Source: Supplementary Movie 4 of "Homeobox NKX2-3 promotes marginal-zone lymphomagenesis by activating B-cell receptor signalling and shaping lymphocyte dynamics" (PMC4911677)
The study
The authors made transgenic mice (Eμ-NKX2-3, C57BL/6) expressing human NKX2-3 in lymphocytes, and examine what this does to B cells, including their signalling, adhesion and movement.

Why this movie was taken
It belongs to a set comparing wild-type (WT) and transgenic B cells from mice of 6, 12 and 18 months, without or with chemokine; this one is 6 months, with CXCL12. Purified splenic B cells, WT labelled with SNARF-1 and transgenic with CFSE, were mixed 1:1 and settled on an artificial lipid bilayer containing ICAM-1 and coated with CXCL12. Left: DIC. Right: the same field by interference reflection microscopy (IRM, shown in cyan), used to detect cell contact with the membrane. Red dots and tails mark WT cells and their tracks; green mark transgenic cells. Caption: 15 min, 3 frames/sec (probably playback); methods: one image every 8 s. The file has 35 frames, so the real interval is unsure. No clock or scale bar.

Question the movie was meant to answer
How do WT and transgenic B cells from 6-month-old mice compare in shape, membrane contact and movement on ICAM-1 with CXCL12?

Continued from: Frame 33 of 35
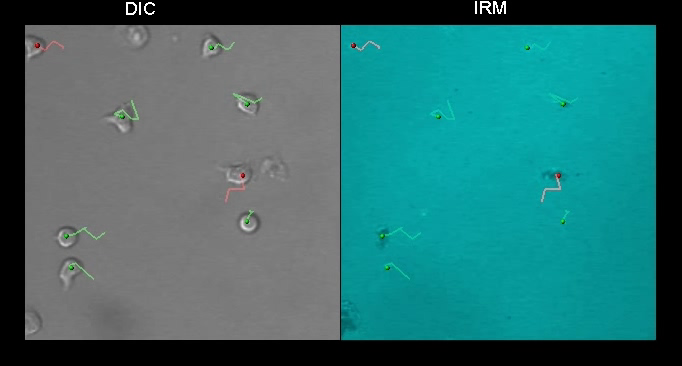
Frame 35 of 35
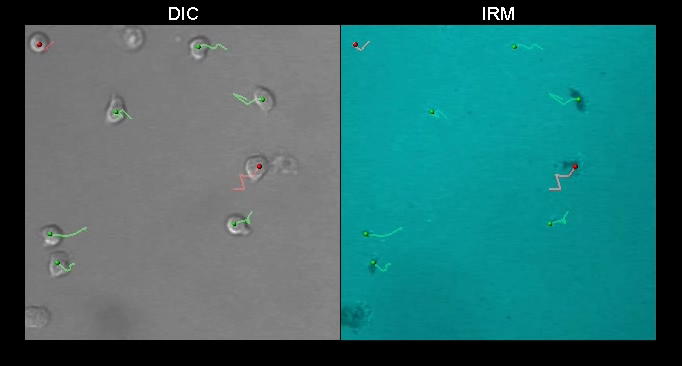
The adherent upper-pair transgenic cell re-engages after its reversal. It rounds up as its remnant becomes a small dark IRM contact, then flattens over a broad footprint lying across its path, advancing about a third of a diameter per interval. LFA-1 bonds probably formed first, then actin-driven spreading brought more ICAM-1 within reach.

The isolated WT cell completes the opposite half-cycle and appears to push an object as it goes. It flattens over a dark footprint fringed by bright, loosely apposed membrane, then rounds up as that contact shrinks and the body shifts away from its transgenic neighbour. The loose debris it now abuts stops drifting and is displaced about half a diameter in the cell's direction, while several weakly attached cells still move the other way. The crawling cell is therefore probably exerting force through its adhesions, which passive drift would not explain. The neighbour stays round, then turns angular and moves off without firm contact, so either cell may drive their separation.

The lower transgenic crawler speeds up as its footprint dwindles, while its companion gains a small one. The former-trio cell repolarises without grip. An unmarked cell at the edge of the field spreads a broad, bright-rimmed contact, but its genotype is unknown.

Both genotypes thus still cycle between adhesion and release at the end; with so few WT cells, this field cannot establish an NKX2-3 effect.

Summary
Each B cell repeatedly grips and releases the membrane. From other work, CXCL12 raises LFA-1 affinity in normal B cells (PMC4741449); LFA-1 binds ICAM-1, while actin pushes membrane outward and myosin retracts it. IRM shows the result as dark, close contacts. If the 35 frames span 15 min, each is about 26 s; at 8 s, the movie lasts about 4.5 min. Cells with a contact typically move 0.4 of a diameter per frame. For a cell 6–7 µm wide this is about 6 µm/min at 26 s but nearly 20 µm/min at 8 s. Follicular B cells average about 8 µm/min in vivo (PMC9627044), so the longer interval is more plausible.

At frame 1 (0 min) cells differ in grip, with one transgenic cell already widely spread. By frame 10 (about 4 min, or 1.2 min at 8 s) that cell has let go and rounded, while the isolated WT cell spreads. Between frames 13 and 25 (5–11 min, or 1.6–3.2 min) this WT cell cycles between spreading and contraction, while the former-trio transgenic cell crawls on changing contacts. In frame 18 transgenic contacts vanish; the first broad one returns at frame 21. From frame 30 (12–13 min, or about 4 min) adhesion still turns over in both genotypes through frame 35, and the isolated WT cell displaces loose debris.

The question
The movie answers partly. Both genotypes show rounded, ragged and elongated shapes, contacts from absent to broad, and movement with frequent turns (frames 10, 16, 24, 35). A clear contact is present in about 90%, 50% and 5% of frames for the three WT cells, and in 3–70% for the six transgenic cells, so the genotypes overlap widely. Net travel overlaps too: about five diameters for two WT cells, and from less than one to ten for transgenic cells, the longest with the drift. The split at frame 18 lasted about three frames. I saw no consistent difference, but a modest one could be missed: one WT cell dominates the WT impression, and drift and the uncertain interval prevent reliable comparison of speeds. In the companion 6-month field without CXCL12, WT cells show contacts less often (about a quarter of observations, against over half here), whereas transgenic cells show them in about 37% in both. One field each cannot separate a chemokine effect from sampling.

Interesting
First, cells protrude and change shape without dark contact (transgenic: frames 4, 15, 24). Chemokine-driven actin activity may not need firm LFA-1 binding. Contact nevertheless goes with movement: cells with a footprint step about 1.7 times as far, whether it is small or broad. The uncoupling is fairly certain, its cause is not; block LFA-1 or omit ICAM-1 while imaging actin.

Second, the isolated WT cell alternates opposed spreading with contraction (frames 13–25), yet gains about five diameters overall against the drift. Uniform CXCL12 may leave competing fronts without a lasting winner. The cycling is clear in one cell, the mechanism speculative; image actin and myosin faster, inhibit myosin II, and compare a CXCL12 gradient.

Third, bright IRM membrane does not predict the next front: the isolated WT cell stepped toward it after frames 16 and 27 but away after frames 24 and 34, and overall about as often away as toward. Loose apposition may be a sampling stage that needs enough LFA-1 engagement to commit. The lack of prediction is moderately certain, the explanation a guess; combine IRM with TIRF of membrane and active LFA-1, varying ICAM-1 density.

